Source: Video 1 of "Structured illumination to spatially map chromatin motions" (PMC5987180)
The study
The authors put a diffractive optical element in a 405-nm laser path to photoactivate a 7 × 7 array of spots at once in the nucleus of cultured human cells, then track each spot to measure chromatin motion.

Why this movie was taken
It is the fixed-cell recording, made for comparison with live cells. A U2OS osteosarcoma cell stably expressing histone H2A fused to photoactivatable GFP (PAGFP-H2A) was fixed with paraformaldehyde, photoactivated, and imaged by epifluorescence. Grey level is photoactivated GFP on chromatin. Single panel. Images were registered to remove translation and rotation of the nucleus. Spots are nominally 1.70 µm apart; no scale bar or clock. The paper gives about 3.16 frames per second for 1 min (200 frames); this file has 185 frames, so exact timing is unsure.

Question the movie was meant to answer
How do the position, shape and brightness of the photoactivated spots behave over time in a fixed nucleus?

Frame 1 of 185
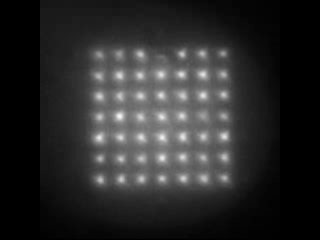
The chromatin of this U2OS nucleus carries PAGFP-H2A, a histone built into the nucleosomes that wrap DNA, so activated GFP marks patches of chromatin. PAGFP is nearly dark until 405-nm light converts its chromophore, which is why the lattice stands out while the rest of the nucleus barely shows. In living cells, chromatin jiggles through thermal and ATP-dependent forces, constrained by polymer linkage and crowding, while most H2A stays bound for minutes or longer. Here paraformaldehyde should have cross-linked histones to DNA and neighbouring proteins. The experiment therefore asks how still the spots remain, setting a floor for apparent motion from noise and drift.

Activation has already happened: 48 of 49 sites form distinct spots, in a lattice spanning roughly 10 µm. Their unequal brightness and slightly irregular shapes probably reflect local chromatin density, though uneven beam power could contribute. The middle site of the top row has only a faint arc, and one site in the fourth row is dim; H2A-poor regions such as nucleoli could explain both, but no nucleolar marker confirms it. Haze between spots is probably mostly activated chromatin above and below focus, so it does not by itself show histone escape. One frame cannot yet show immobility.

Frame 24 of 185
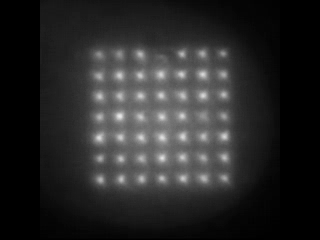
The tagged chromatin holds its place over this interval, about 7 s at the paper's frame rate. Each patch keeps its position in the lattice and its own outline, down to the lopsided tails on individual spots, the faint arc in the top row and the dim fourth-row site. That is what cross-linked nucleosomes should do, since paraformaldehyde ties the chromatin polymer into a protein network that resists thermal jiggling. Still, live chromatin typically shifts only about 100 nm or so in seconds, so stillness by eye fits fixation without proving it. Registration also hides whole-nucleus drift, leaving only relative motion to judge.

The one steady change is a slight dimming of the spots, spread across the array. Photobleaching of activated GFP is the likely cause: H2A leaving the patches should blur their edges and fill the gaps, and neither is evident. A small focus drift could contribute, but the sharp local shapes argue against a large one.

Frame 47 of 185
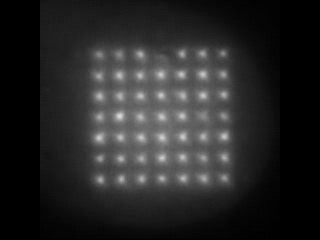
The cross-linked chromatin still shows no visible rearrangement, now about 15 s in at the paper's frame rate. Neighbouring patches keep their spacing and lopsided outlines, so no part of the nucleus visibly stretches or shears relative to another, a kind of motion that registration for translation and rotation would not remove.

The activated GFP keeps fading slowly and gradually. The patches largely keep their brightness ranking: the brightest, in the fourth row, still leads, and its dim neighbour in the same row stays dim. Photobleaching fits this, since molecules under similar illumination lose fluorescence at similar fractional rates however many a patch holds. The gaps do not brighten as the patches dim, which again argues against H2A spreading locally. That retention alone cannot confirm fixation, though: in living cells most H2A also stays in its nucleosomes over such times. The better test is sub-pixel tracking of how much the patches wander relative to one another.

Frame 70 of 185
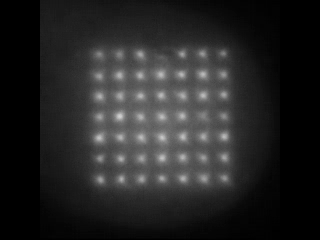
The chromatin patches again hold their lattice, now about 22 s in at the paper's frame rate, with no visible drift of one patch toward another, as expected of cross-linked chromatin. Lopsided patches keep their tails pointing the same way and their widths do not grow, so there is no sign of local twisting or spreading of the labelled nucleosomes.

The activated GFP has now lost about a fifth of its signal above the local haze, gradually and across the array, while the gaps get no brighter, so bleaching remains the simplest explanation. The weakest label follows the same course. The arc at the missing top-row site looks more like a smudge in a single frame, but its curved outline survives when neighbouring frames are averaged, and it has lost about the same fraction as the full patches. The chromatin there has therefore probably not rearranged: the same small group of labelled nucleosomes is bleaching in place, and the grain of the image takes up more of a feature that faint. The low label at this site looks like a stable property of that part of the nucleus or of its activation.

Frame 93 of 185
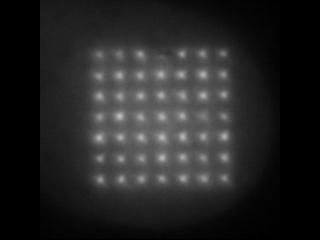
The cross-linked chromatin still holds its arrangement, about 29 s in at the paper's frame rate. Neighbouring patches keep their spacing and lopsided tails, so no slow relative displacement has built up to a visible size. Constrained jiggling need not build up, however, so this stillness says little about small, rapid motion.

The activated GFP fades further, to about 73% of its starting signal above the local haze. The brightest fourth-row patch now stands out less from its neighbours, as proportional bleaching would predict, since the patch with most signal loses most in absolute terms. The gaps have dimmed by only about 16%. Out-of-focus signal, autofluorescence or weak activation of dark PAGFP by the imaging light could sustain them; the patches do not widen, which argues against defocus or histone spread.

The unactivated nucleus beyond one side and corner of the array behaves differently: it has brightened by roughly 10% since the start while the patches faded. Histones escaping from the array should brighten its immediate surroundings most, but here the gain is largest far from the patches. Slow conversion of dark PAGFP by the imaging light is a likelier cause, although that does not by itself explain why only one side gains.

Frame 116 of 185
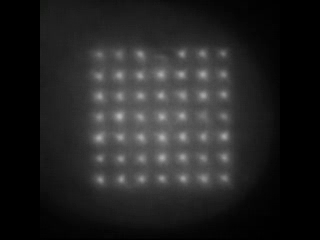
The cross-linked chromatin shows no visible rearrangement through about 37 s at the paper's frame rate. The patches keep their spacing and the direction of their tails, and their widths stay steady, so the small differences in sharpness do not build into displacement or spreading.

The activated GFP dims further, to about two-thirds of its starting signal above the haze, still consistent with bleaching. The dim fourth-row patch fades almost in step with the rest, keeping a little over half the contrast of a typical patch, and it has not visibly moved or widened. A low-label region that was gaining histone from its neighbours should instead catch up with them. The site missing from the top row also stays unfilled, so labelled H2A is not visibly entering these weakly labelled regions.

This fading matters for the fixed-cell baseline. As each patch emits fewer photons, its centre can be located less precisely. The patches' apparent frame-to-frame scatter has already crept up, from about 6 nm in the first seconds to about 7 nm now. An increase that small and gradual, in step with the dimming, is probably loss of precision and does not mean that the chromatin has loosened.

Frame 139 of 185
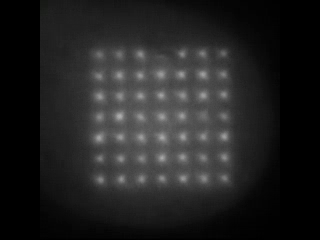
The cross-linked chromatin still shows no visible rearrangement, now about 44 s in at the paper's frame rate. Patches keep their spacing and lopsided outlines. Averaged over a few seconds, a typical patch lies only about 7 nm from its starting place relative to the others, no more than its apparent scatter from one frame to the next.

The longer the array holds, the more this stillness favours fixation, because chromatin in living cells explores more space with time, though its tethering makes that growth slow. Each patch also averages many nucleosomes, so their independent jiggling largely cancels and the patch centre moves less than any single nucleosome. An unmoving patch therefore rules out sizeable collective movement better than it rules out motion inside the patch.

The activated GFP fades only slightly further, as expected from continued bleaching. The brightest fourth-row patch still leads, its dim neighbour keeps its lower share of the signal, and the missing top-row site stays unfilled, so there is still no sign of labelled H2A redistributing between patches.

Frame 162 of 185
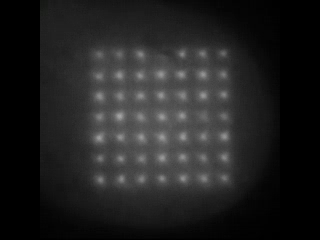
The cross-linked chromatin again shows no visible rearrangement, now about 51 s in at the paper's frame rate. The patches keep their spacing and lopsided tails, and the activated GFP fades slightly further across the array, as continued bleaching predicts. The brightest fourth-row patch still leads, while its dim neighbour stays in place at roughly half the contrast of a typical patch.

The faint top-row arc now looks more like a smudge below a dark, slanted edge. It has lost about the same fraction of its signal as the patches and has kept its place beside them, so this is a faint feature sinking into the grain and gives no evidence of chromatin shifting.

The lasting pattern says most about bound H2A. In living nuclei, unbound histones move too fast to be followed as dots [PMC6504897] and would probably cross the 1.7 µm between patches in under a second. Here activation came after fixation, so paraformaldehyde had probably already trapped much of any unbound pool; whatever escaped cross-linking could have dispersed before the first frame and joined the haze. The H2A still in the patches must be held there, by nucleosome binding, cross-links or both.

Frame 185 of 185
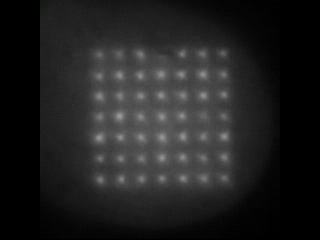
The cross-linked chromatin ends the recording in the arrangement it began with, about 58 s in at the paper's frame rate. Over this last interval the patches keep their spacing and lopsided tails, and the activated GFP fades only slightly. The brightest fourth-row patch still leads, its dim neighbour stays in place, and the missing top-row site remains unfilled, its faint arc dimmed in step with the patches.

Across the whole movie, then, patch position and shape hold while the patches lose about 46% of their signal above the haze. The simplest account is H2A held in a chromatin network that does not visibly deform, with its GFP gradually bleaching. Followed one by one, the patches wander relative to each other by about 8 nm over half a second and only about 11 nm over 44 s, close to the limit set by image noise.

The companion recording, presumably the live cell, shows what unfixed chromatin does: its patches change shape and blur by eye, and their relative displacements grow from about 23 to about 60 nm over the same lags. That contrast supports this nucleus being the fixed one. Elsewhere, formaldehyde likewise severely suppressed the motion of single nucleosomes in human cells [PMC6504897].

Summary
PAGFP-H2A sits in nucleosomes, so photoactivation writes a fluorescent pattern onto chromatin that persists while the histone stays bound and the chromatin stays put. At frame 1, 48 of 49 sites formed distinct patches of unequal brightness; the middle top-row site had only a faint arc and one fourth-row patch was dim. Through frames 47, 93, 139 and 185 (about 15, 29, 44 and 58 s at the paper's frame rate), the patches kept their spacing, widths and lopsided outlines, with no visible drift, shear or spreading. Their signal above the haze fell steadily to about 86, 73, 64 and 54% of its start. Every patch, and even the faint arc, lost a similar fraction, and the gaps did not fill. Photobleaching of activated GFP explains this best, because escaping histones should have blurred the patches. Paraformaldehyde cross-links probably hold the chromatin network, although nucleosome binding alone could retain most H2A for a minute: in living human cells, GFP-H2A takes tens of minutes to exchange [PMC3000355].

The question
The patches stay in place, keep their shapes and slowly dim. Frames 1 and 185 show this most directly, and frames 47, 93 and 139 show that the fading is gradual while the lattice holds. Tracked relative to one another, patches move about 8 nm over half a second and about 11 nm over 44 s. In the companion recording, presumably the live cell, the same lags give about 23 and 60 nm, and the patches visibly change shape. The contrast supports the fixed assignment and makes this movie a usable noise floor. Limits remain: registration has removed shared translation and rotation, and file compression may hide or add a few nanometres. The apparent frame-to-frame scatter also rises from about 6 to 8 nm as the patches dim, so later jitter would need correcting for photon number before being read as chromatin movement.

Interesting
1. The middle top-row site never forms a patch and borders a dark, slanted edge, while one fourth-row site stays dim. Nucleoli or other H2A-poor regions could explain both. I am moderately confident of low local label, less so of nucleoli. Staining DNA and a nucleolar protein such as fibrillarin, and activating the same sites with a shifted array, would separate this from uneven beam power.

2. The nucleus outside the array does not fade with the patches; on one side and corner it brightens by up to about 18% by the end, most strongly far from the array. Histones leaking from the patches should do the reverse, so slow activation of dark PAGFP by imaging light is likelier, with uneven illumination or nuclear thickness perhaps making it one-sided. Confidence is low to moderate. Imaging an unactivated fixed nucleus under the same light would test this.

3. Most patches are slightly stretched along similar diagonals, and in the companion recording along a nearly perpendicular one. A shared direction within each nucleus suggests optics as well as chromatin texture; the change of direction between nuclei could be astigmatism on opposite sides of focus. Confidence is low to moderate. Activating a uniform PAGFP film at several focus heights would test it: optical stretching should turn with focus.

